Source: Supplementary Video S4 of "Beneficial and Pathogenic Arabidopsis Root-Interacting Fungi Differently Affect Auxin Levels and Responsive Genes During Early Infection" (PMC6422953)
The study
The authors expose Arabidopsis thaliana roots to beneficial or pathogenic root-interacting fungi and follow the auxin response of the root during the first day of contact, using a fluorescent reporter and hormone measurements.

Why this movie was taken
It is one of a set of five, a no-spore control and one movie per fungus. Here the root tip of a 12-day-old seedling carrying DR5::EGFP-DR5v2::tdTomato received 2 µl of a spore suspension (2 × 10^6 spores/ml) of Alternaria brassicicola, a necrotrophic pathogen. The seedling was held in low-melting agarose in nutrient medium. Red is tdTomato, driven by the auxin-responsive DR5v2 promoter; it reports auxin-responsive expression, not auxin itself. The fungus is not labelled. Single panel, light sheet microscopy, 20x objective, 561 nm excitation, image stacks every 30 min. The caption calls it a 17 h recording; the printed clock, probably hours:minutes, runs from 0:00 to 4:00 in the usable frames. No scale bar is visible.

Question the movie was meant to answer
Does the reporter signal in the root change over time after the spores are applied, and if so where and when?

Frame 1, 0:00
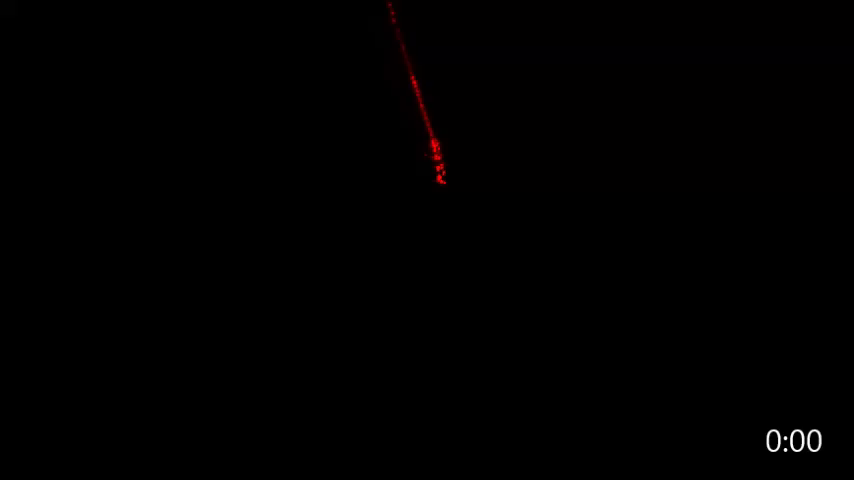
The root tip grows from a small stem cell niche around the quiescent centre, which lies between the meristem and the protective cap (columella and lateral root cap). In Arabidopsis generally, auxin flows rootward through the stele, collects near the niche and columella through PIN transporters, and partly returns shootward through the outer layers. In the nucleus, auxin brings TIR1/AFB receptors and Aux/IAA repressors together; the repressors are degraded, and ARF factors activate promoters such as DR5v2. The tdTomato reporter therefore follows transcriptional output, lagging behind auxin while the protein is made and matures, and its persistence can hide a fall. Alternaria brassicicola, a necrotroph that kills host tissue to feed, might alter this output through wounding, defence signalling or changed auxin transport.

At the first time point, the root already shows a largely normal-looking auxin response pattern: strongest in separate spots at the apex, probably nuclei of cap and niche cells, and continuing shootward as a narrow central strand, probably vascular files. That strand weakens farther from the tip, while the outer tissues are almost silent. This is the baseline, and it shows no evident response to the fungus. The unlabelled spores cannot be located, so contact and germination cannot be judged.

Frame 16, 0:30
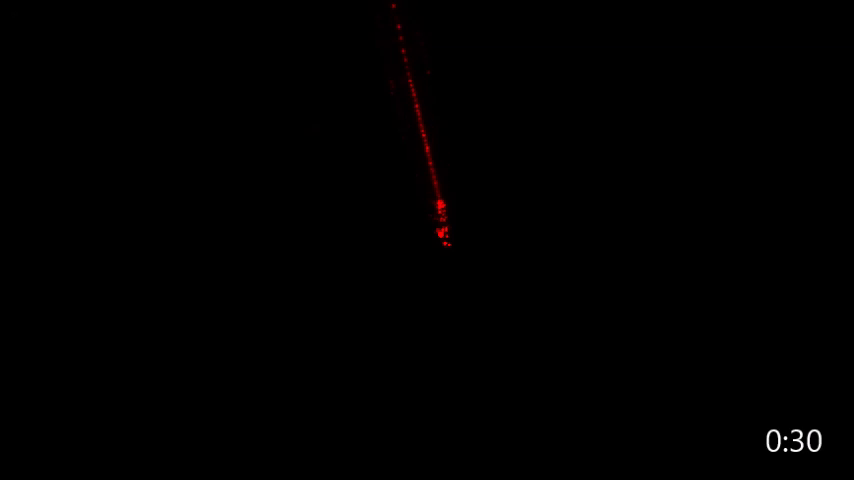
The root is probably growing forward through the agarose. Its reporter-positive apex has advanced by about one and a half times its own length, and a longer central strand now trails behind. In roots generally, cells leaving the meristem take up water and lengthen, pushing the tip ahead. The strand resolves into single spots, probably nuclei of vascular files, spaced more widely shootward, as expected where cells elongate. The strand nuclei cannot be matched between time points, so sample drift could account for part of the advance.

The auxin response keeps its apical maximum and central strand. Within the apex, the spots are regrouped, with clearer gaps between the presumed niche and cap cells; slight root rotation or a different depth could cause this. Very faint spots now flank the strand well behind the tip, probably in outer-layer nuclei. That may be the start of outer-tissue expression, but one time point cannot separate it from imaging variation, nor link it to the fungus.

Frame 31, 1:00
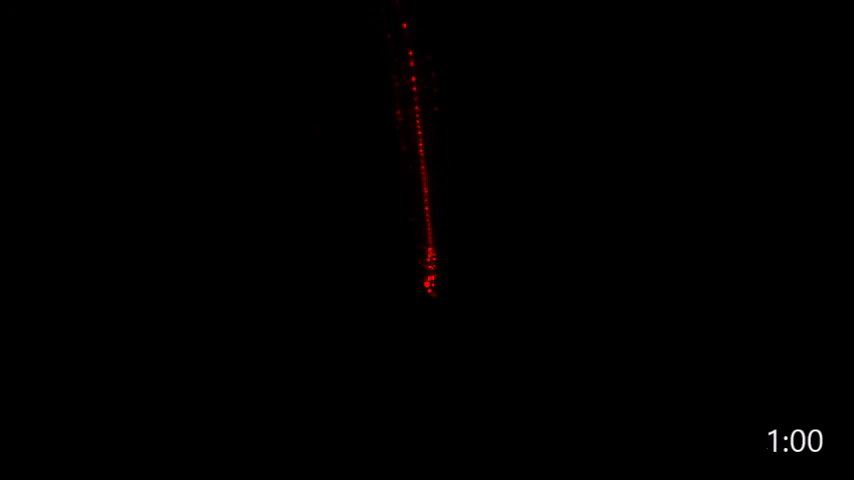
Cells behind the meristem are lengthening and pushing the tip forward, by about one apex length this time. Several strand nuclei can be tentatively matched by their spacing across this interval. The gap between the two oldest has widened, and the tip has moved about twice as far as they have, as expected if cells between them elongate. The whole strand has also swung slightly while staying nearly straight, which suggests that the root pivoted in the gel rather than bent by unequal growth.

The auxin response is strengthening in the outer tissues well behind the tip. More and brighter spots, probably epidermal or cortical nuclei, flank the strand on both sides, supporting the earlier hint. Because reporter protein takes time to accumulate, induction probably began earlier. The older strand nuclei also brighten, however, so a shift in depth or illumination could contribute. The apical maximum persists. The no-spore root of the same study shows no such outer nuclei at this time, so the rise is not simply what every mounted root does; but one root per treatment, lying at a different angle, cannot show that the fungus caused it.

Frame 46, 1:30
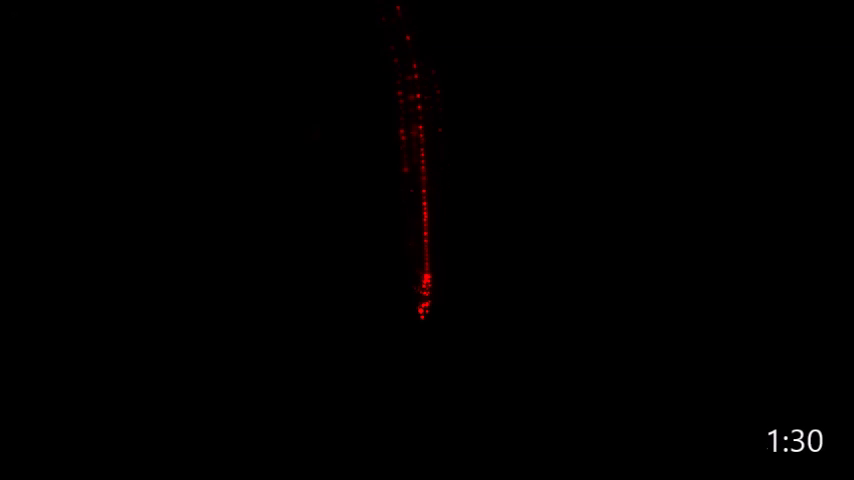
The root is still extending, but the tip has advanced only a little over half an apex length, less than in the earlier intervals. Tentatively matched nuclei show where the strand is stretching: the oldest gap hardly changed, while some gaps closer to the tip widened and the apex moved about twice as far as the oldest matched nuclei. This fits a zone of elongating cells behind the meristem.

The younger strand has also turned relative to the older part, so the root is now bending, not just pivoting. Outer-tissue auxin response keeps rising near this bend, mainly on its inner flank, where more nuclei are bright, some closer to the tip. The oldest strand nuclei do not brighten with them, which weakens a general illumination explanation. In roots, high auxin restrains elongation, so asymmetric auxin could cause this curvature, perhaps gravitropically. Unequal depth or illumination could exaggerate the asymmetry, and a fungal cause remains unproven.

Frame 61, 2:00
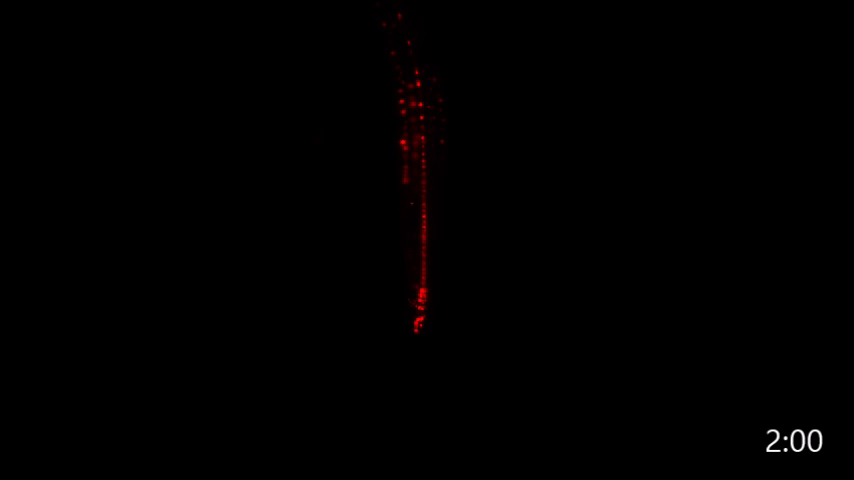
The root's advance is slowing again: the tip has moved only about a third of an apex length, while the oldest matched strand nuclei have moved about half as far. Cells in between are therefore still elongating, but adding less length. In Arabidopsis generally, raised auxin restrains elongation within minutes (PMC10264606), which would fit the rising outer-tissue response. However, the no-spore root slows similarly over its first two hours while its outer tissues stay silent, so mounting, light stress or settling of the gel may explain much of the slowing.

The root bends further, its apex swinging toward the flank with the stronger response. There, some epidermal or cortical nuclei brighten, one pair markedly, while the opposite flank gains only faint spots. The lowest bright nuclei on the inner flank seem to have been carried along with the growing tissue, so the response is intensifying mainly in place, with no clear spread toward the tip. The apical maximum persists. The strand nearer the apex looks dimmer and less resolved, which a tilt out of focus or reporter beginning to leave its nuclei could explain; lasting reporter protein makes a rapid fall in auxin response hard to infer.

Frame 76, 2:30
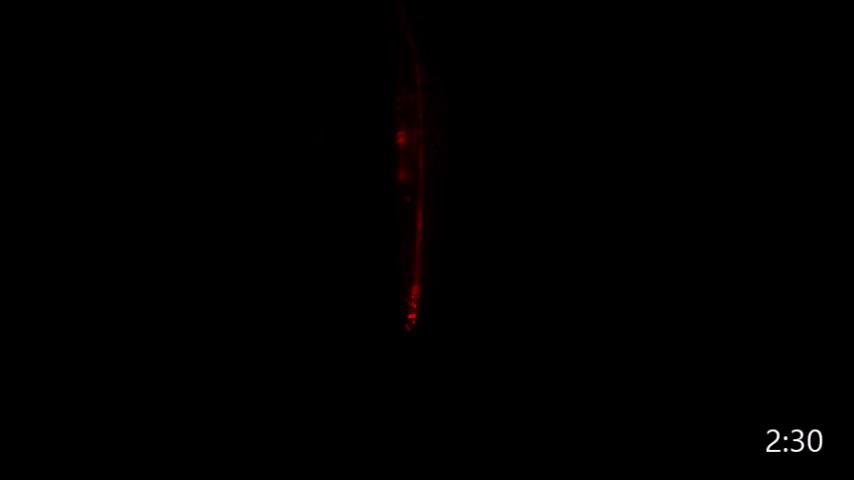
The root's cells are probably losing their nuclear compartments, beginning in the older tissue. In the vascular strand well behind the tip, nuclei that stood apart half an hour ago have dissolved into one continuous thread: the bright spots dimmed and most gaps between them filled in. The thread has stayed almost as thin as before, whereas a loss of focus strong enough to erase such widely spaced nuclei would have thickened it several-fold. The tdTomato has therefore most likely escaped from the nuclei and spread along the narrow cells. On the inner flank, the brightest nuclei swell to about three times their area while their local signal hardly changes, as expected if the reporter is filling the cell, although blur alone could do that. In dying Arabidopsis root cap cells, nuclear tdTomato escapes in this way when the nuclear envelope fails, and the vacuole collapses soon afterwards (PMC7615778).

Growth has stopped: the apex and the inner-flank nuclei have shifted slightly shootward together, with almost no measurable elongation between them, while the apex still swings a little toward the inner flank. The apex keeps distinct nuclei and remains a maximum, though its signal is down by about a quarter. The damage thus seems to reach the stem cell niche and cap last. A necrotroph's toxins could cause this, but neither spores nor cell viability are visible, so both death and its cause are inferred. The dimming is not evidence that auxin itself fell.

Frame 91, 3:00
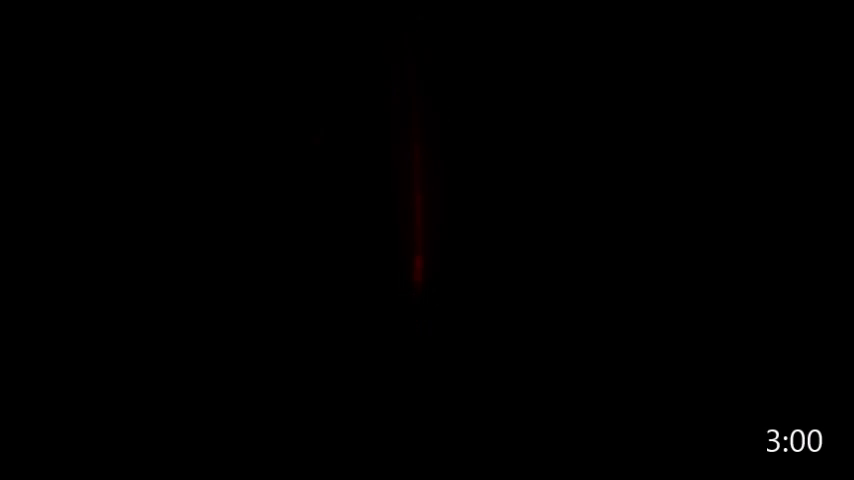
The collapse now reaches the apex: the nuclei of the presumed niche and cap cells, distinct half an hour ago, have merged into one dim patch with about half the signal, and the whole root keeps only about a third of its reporter light. The bright inner-flank nuclei are gone, leaving a weak diffuse signal across the outer tissues. The apex is still brighter than the central strand, so the old pattern survives as a smear, not as nuclei. Cells that have lost their internal membranes would leave such a picture, as escaped tdTomato disperses and is perhaps degraded. Ordinary shutdown of the promoter would be a poor explanation, because a persistent protein would linger in intact nuclei. A shift in depth may add to the dimming, but the root's margins have not broadened much, as they should if defocus were the main cause.

The visible apex has drawn back by nearly one apex length, and the bend has straightened. Loss of turgor would make the stretched cells of the elongation zone shrink and the root go slack, which fits dying tissue; so large a retreat probably also includes slipping in the gel. Nothing here shows the fungus on or in the root.

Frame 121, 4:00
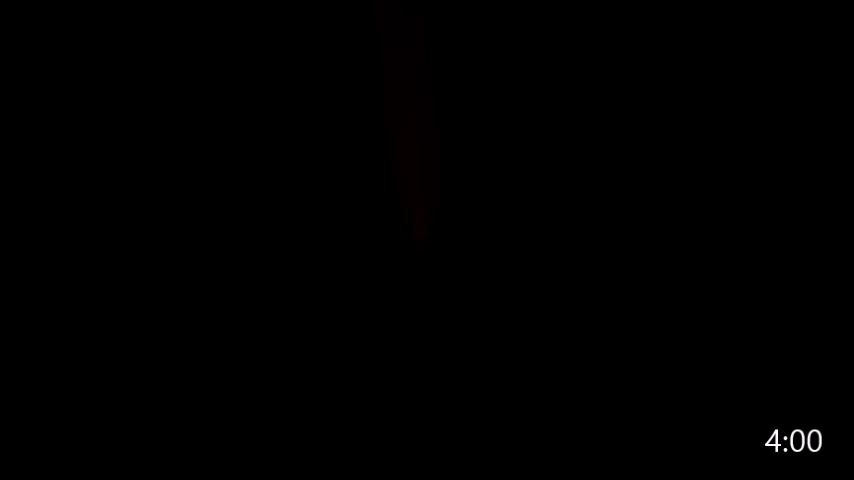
The root has lost every nuclear auxin-response signal. What remains is a weak, nearly even haze that fills a root-shaped outline, with a tapering tip and about the usual width; the central strand no longer stands out and the apex is barely brighter than the rest. The root is thus still in view, but its cells no longer hold the reporter in nuclei, as expected of tissue that has died and released its contents. The haze is probably dispersed tdTomato or autofluorescence, and it does not keep fading: it is a little stronger at 4:00 than at 3:30, which argues against simple bleaching or steady drift out of the plane. In the no-spore root at the same age of recording, apical maximum and strand nuclei remain distinct.

The tip has drawn back by about one further apex length, and the older part of the root now lies obliquely, so the organ has shrunk, slipped or both. Some change in depth cannot be excluded, and without a viability stain death remains an inference. The sequence so far is an early rise of auxin response in outer tissues, then a loss of nuclear reporter that began in older tissue at 2:30 and took the apex by 3:00. Absence of signal here reports failing cells at least as much as absence of auxin, and whether the necrotroph, its secreted toxins or handling killed them is not shown.

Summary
The root tip grows from its stem cell niche, and cells leaving the meristem elongate and push the tip forward. In Arabidopsis generally, auxin collects near the niche and cap, and auxin-driven degradation of Aux/IAA repressors lets ARFs activate promoters such as DR5v2. At 0:00 this root shows that familiar response: an apical maximum, a probable vascular strand and nearly silent outer tissues.

From 0:00 to 1:00 the tip advances about two and a half apex lengths, and less than one in the second hour. Faint nuclei, probably epidermal or cortical, appear beside the strand well behind the tip at 0:30. By 2:00 they are more numerous and brighter, mainly on the inner side of a developing bend. The apical maximum persists.

Then the response collapses. At 2:30 the strand's nuclei dissolve into a continuous, still thin thread while the apex keeps its nuclei; at 3:00 the apical nuclei are lost too; by 4:00 only a faint haze fills the root outline, and the tip has drawn back by roughly two apex lengths. No nuclear signal returns by 17:00, and the root hardly moves. The likeliest reading is that cells released their nuclear reporter and died, with shrinkage or slipping; infection itself is not visible.

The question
Yes, in two phases. First, auxin-responsive expression rises in outer tissues well behind the tip: absent at 0:00, faint at 0:30, clear at 1:00, stronger at 1:30 and 2:00, especially on one flank. Apex and strand show no convincing change meanwhile. Second, the nuclear signal disappears everywhere between 2:00 and about 3:00-3:30, older tissue first and apex last, and stays absent to the end.

The no-spore root differs in both: its outer tissues stay nearly silent for about five hours, brightening mainly later, and its apical maximum and strand nuclei persist for 17 h. Loss is therefore not the usual fate of a mounted root. The *Verticillium dahliae* root also loses its nuclear signal, more slowly, whereas the *Piriformospora indica* root brightens. Each condition is one root, so this fits an effect of the pathogens but does not prove it. Loss of reporter from failing cells must not be read as a measured fall in auxin.

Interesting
First, the loss looks like escape from nuclei, not defocus or promoter shutdown: blurring enough to merge the strand nuclei would have thickened the strand several-fold. In dying root cap cells nuclear tdTomato escapes when the nuclear envelope fails (PMC7615778). Confidence is moderate to good for loss of nuclear compartments, lower for death and its cause. Propidium iodide, a constitutive nuclear marker, and germinated spores compared with heat-killed spores or spore-free filtrate would test whether cells die and whether a secreted toxin suffices.

Second, older tissue fails before the apex. Mature, vacuolated cells may be more vulnerable than small meristem cells, or spores and toxin may have reached them first. Confidence is low to moderate; the *V. dahliae* root shows a similar order. Labelled fungus and local application would separate these.

Third, outer nuclei brighten in place, with the inner flank favoured even in faint spots beside the apex at 0:00, before the bend. This could be lateral root cap auxin feeding a gravitropic response, an early reaction to the fungus, or one-sided illumination. The concurrent slowing of the tip need not follow from it, since the no-spore root slows without an early outer response. Confidence is low. Rotating the root, imaging from both sides and *pin2* or *aux1* mutants would test it.

